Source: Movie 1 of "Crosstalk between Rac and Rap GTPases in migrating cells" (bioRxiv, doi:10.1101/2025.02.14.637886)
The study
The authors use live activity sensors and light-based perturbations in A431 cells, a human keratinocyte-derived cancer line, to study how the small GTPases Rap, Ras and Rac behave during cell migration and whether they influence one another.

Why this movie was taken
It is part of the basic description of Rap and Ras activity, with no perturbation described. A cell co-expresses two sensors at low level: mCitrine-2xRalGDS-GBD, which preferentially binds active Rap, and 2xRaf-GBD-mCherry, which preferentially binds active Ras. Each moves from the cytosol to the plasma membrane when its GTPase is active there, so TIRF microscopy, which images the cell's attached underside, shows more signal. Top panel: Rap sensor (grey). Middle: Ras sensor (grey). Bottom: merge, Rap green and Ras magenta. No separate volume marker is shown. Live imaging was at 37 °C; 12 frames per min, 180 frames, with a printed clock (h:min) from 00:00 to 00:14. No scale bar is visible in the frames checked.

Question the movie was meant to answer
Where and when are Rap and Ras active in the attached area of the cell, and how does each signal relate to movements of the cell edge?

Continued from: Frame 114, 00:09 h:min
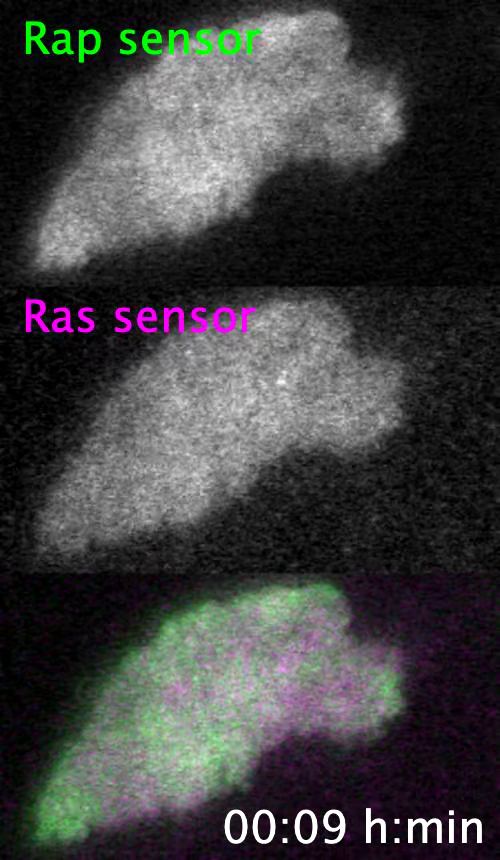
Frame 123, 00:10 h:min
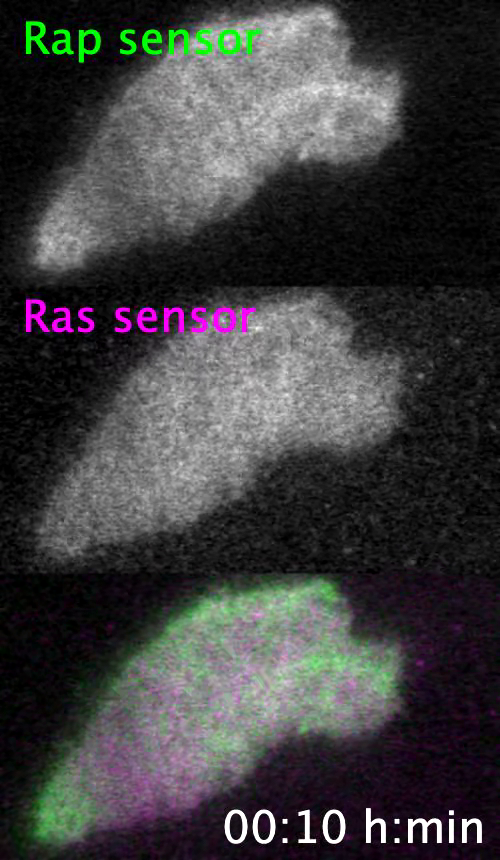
Active Rap is moving into the lobe as its core in the cell body is switched off. Over about 45 seconds the remnant beside the notched margin shrinks toward the lobe's base and dims, while Rap first rises along the base's outer side, then spreads through the lobe. By the end it forms a curved band across the lobe, leaving a dimmer interior. This could be the front of a spreading activation or Rap held at a membrane fold. The Ras sensor lacks the band, making closer contact alone unlikely.

The pointed corner keeps a compact Rap-rich zone, while Rap drains from the membrane behind it, leaving Ras relatively dominant. GAPs probably outpace loading there, with local loading sustaining the tip, which still does not clearly advance.

The notched margin near the lobe draws in slightly and smooths after Rap has fallen, suggesting a small, delayed withdrawal. The lobe's outer corner extends a little as its Rap rises, but its tip does not. The Ras sensor stays broadly even, and its small spot fades.

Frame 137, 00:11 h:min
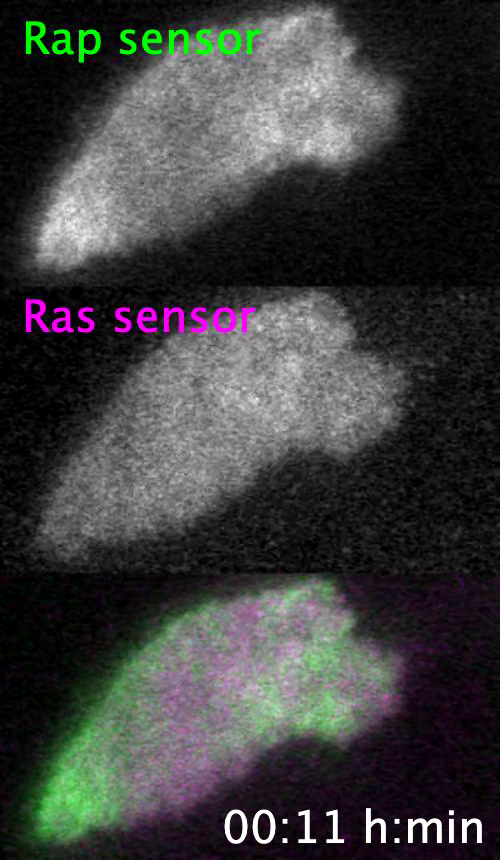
Active Rap is separating toward the cell's two ends, leaving the middle depleted. The cell body first reloads Rap in a broad patch near the notched margin. Over the next 20 to 30 seconds this patch fades from its pointed-corner side and condenses at the lobe's base, probably because GAPs outpace loading on one side, as in the earlier drift.

The pointed corner reloads independently. Its compact zone tightens against the flank rim while the body patch is still strong, then intensifies and spreads inward and along the flank, suggesting renewed local loading. The flank there perhaps bulges slightly, but the tip still does not extend.

The lobe's curved band fades without sweeping forward, making a travelling front less likely, and Rap returns to its inner margin. The lobe's outer tip rounds back a little as its Rap falls, and the Rap-poor notched margin smooths and draws in slightly, strengthening the link between low Rap and withdrawal.

The Ras sensor stays broadly even, if anything weaker at the Rap-rich corner, which argues against closer contact there.

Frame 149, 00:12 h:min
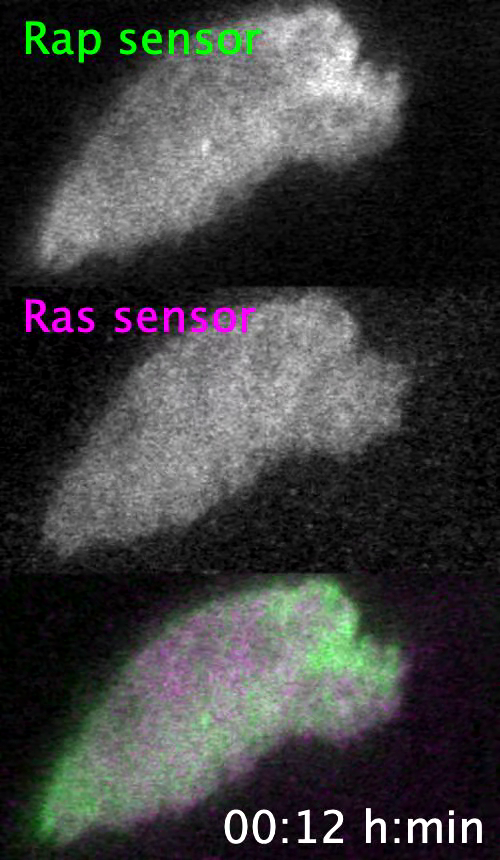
Active Rap is shutting down at the pointed corner and reloading on the lobe's outer side, so the two-ended pattern does not last. The pointed corner stays intense for about 20 seconds, then shrinks toward its tip and fades, probably as GAPs outpace loading. Over the same period, Rap leaves the lobe's inner margin, becomes widespread through the lobe, and finally concentrates at the cleft between the lobe and the neighbouring shoulder of the cell body. This sequence could reflect activity spreading across the lobe, or separate local loading as the first site switches off.

The shoulder and the lobe's outer tip extend by about 1% of the cell's length while the cleft deepens between them, so edge Rap again accompanies modest protrusion without clearly preceding it. The far flank draws in a little near the pointed corner as its Rap falls. Rap partly refills the membrane along the notched margin, which re-forms small projections but does not clearly advance.

The Ras sensor rises by less than a tenth on the extending shoulder, where Rap rises by about a third, and hardly changes at the cleft itself. Overlapping membrane or closer contact could contribute a little, but cannot explain most of the Rap focus.

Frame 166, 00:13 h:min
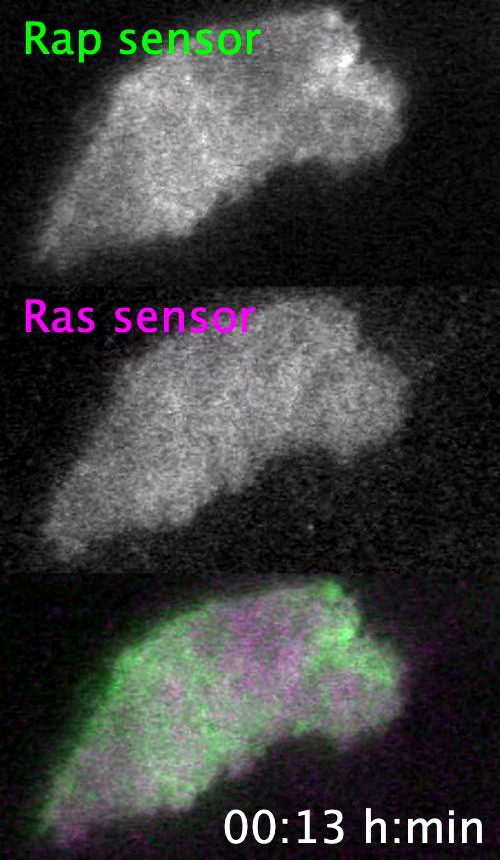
Active Rap is leaving both ends of the cell and reloading in the cell body. Rap at the cleft and along the flank rim by the pointed corner first intensifies, then both fade over the last 40 seconds or so as GAPs probably outpace loading. A patch appears beside the notched margin while the ends are still bright, favouring fresh loading over freed sensor alone. It grows toward the margin's middle, then broadens across the body to the far flank as its peak softens.

The notched margin shows a small blunt corner where the patch reaches it, but this stretch mostly holds its place. The corner is left behind as the membrane on either side withdraws, most of all toward the pointed corner, where the margin draws in by about 2% of the cell's length as Rap leaves. Rap here marks the edge that is kept rather than one it pushes out, which would fit Rap supporting adhesion. On the far flank, the part nearest the pointed corner also draws in, while the shoulder that the patch reaches starts to move outward. The cleft becomes shallower as its Rap falls, so edge filling can outlast strong Rap.

The Ras sensor stays nearly even, making the switch mainly Rap-selective.

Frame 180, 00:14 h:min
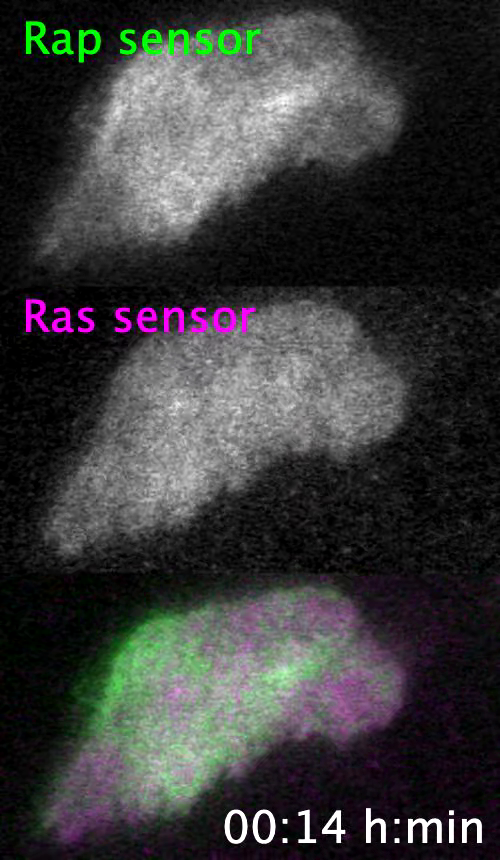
Active Rap is being reloaded at the far flank's shoulder while it drains from the pointed corner and lobe. The shoulder pushes out by 2 to 3% of the cell's length within about 40 seconds, one of this cell's largest quick protrusions, and Rap there climbs to its peak roughly 20 to 35 seconds after the fastest advance. Movement therefore leads the Rap peak, as if Rap were being loaded into, or stabilising, newly extended edge. The flank beside it, toward the Rap-poor corner, draws in. Rap along the lobe's outer side fades meanwhile, probably as GAPs outpace loading, yet the cleft fills in to a smoother edge.

As the shoulder dims, a sharp Rap streak appears at the lobe's base within about 10 to 20 seconds. No crest crosses the membrane between them, suggesting separate loading, though freed sensor may contribute.

The Ras sensor forms neither shoulder patch nor streak. Over the whole movie, active Rap relocates within tens of seconds, and edge Rap is on average about 13% enriched 20 seconds after the edge advances, and depleted by a similar, slightly smaller amount after it retracts. It shows no such enrichment in the half minute before. Ras at the edge changes by only 1 to 2%.

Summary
Exchange factors load Rap and Ras with GTP, GAPs switch them off, and each sensor binds the active form at the attached membrane. In this A431 cell, Rap activity never settles into a fixed polarity. At 00:00 it marks one flank and the central area, while the lobe is low. At about 00:02 it condenses into an intense interior domain beside the notched margin, then declines by 00:03 as the flank and pointed corner gain Rap. The interior domain returns repeatedly, extending along the notched margin at 00:06, while a compact focus holds on the lobe's inner margin from about 00:05 to 00:08. By 00:09 to 00:11 the pointed corner, flank and lobe are Rap-rich in turn. At 00:14 Rap lies along the flank's shoulder and a streak at the lobe's base. Local loading and GAP activity probably drive these shifts. Ras stays nearly uniform. The cell does not travel far, but its attached area shrinks by about a tenth, mainly as part of the far flank withdraws (about 7% of the cell's length, mostly between 00:06 and 00:08).

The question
Largely, for this one cell. The Rap sensor is enriched in shifting interior domains and edge zones lasting tens of seconds to a few minutes (00:02, 00:06, 00:09, 00:14). Ras is broadly even; its local changes are about a third the size of Rap's and follow Rap by some 10 to 15 seconds, as a weak echo. At the edge, movement usually comes first: Rap enrichment peaks about 20 to 25 seconds after local advance (about 13%, still raised a minute later) and falls after retraction, whereas Ras changes by 1 to 2%. This timing suggests that Rap more often consolidates new edge than starts it. Rac, in earlier work, peaks during protrusion with almost no delay (PMC10724141). There are exceptions: the intense domain at 00:02 lies beside a margin that barely moves, and at the lobe's inner margin Rap is bright before the edge fills in. The link is a correlation, and without a volume marker, contact or thickness effects cannot be fully excluded, although the even Ras signal makes them unlikely as the main cause.

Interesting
1. Interior Rap flares and collapses repeatedly; near the lobe's base it peaks five times, about two and a half minutes apart (about 00:02, 00:05, 00:08, 00:10, 00:13). This could reflect an excitable circuit with positive feedback and delayed GAP inhibition, as proposed for Rap and Ras waves in Dictyostelium (PMC6413885). Recurrence is clear; a true period and the mechanism are guesses. Brief optogenetic Rap activation could test for a threshold and refractory period, and GAP depletion should prolong flares.

2. The lobe excludes Rap at 00:00 and 00:02 although the Ras sensor shows it attached, then admits Rap later. Local GAP enrichment or missing exchange factor could explain this. I am fairly sure of the exclusion, unsure of its cause. Imaging tagged regulators with a membrane marker would help.

3. A compact Rap focus persists on the lobe's inner margin (00:05–00:08) while nearby Rap changes, and the concave edge beside it then fills in by about 2% of the cell's length. An adhesion or membrane fold might sustain it. Confidence in persistence is high, in either cause low. Co-imaging paxillin or talin with a membrane marker, plus sensor photobleaching, would separate adhesion-linked activity, folding and trapping.

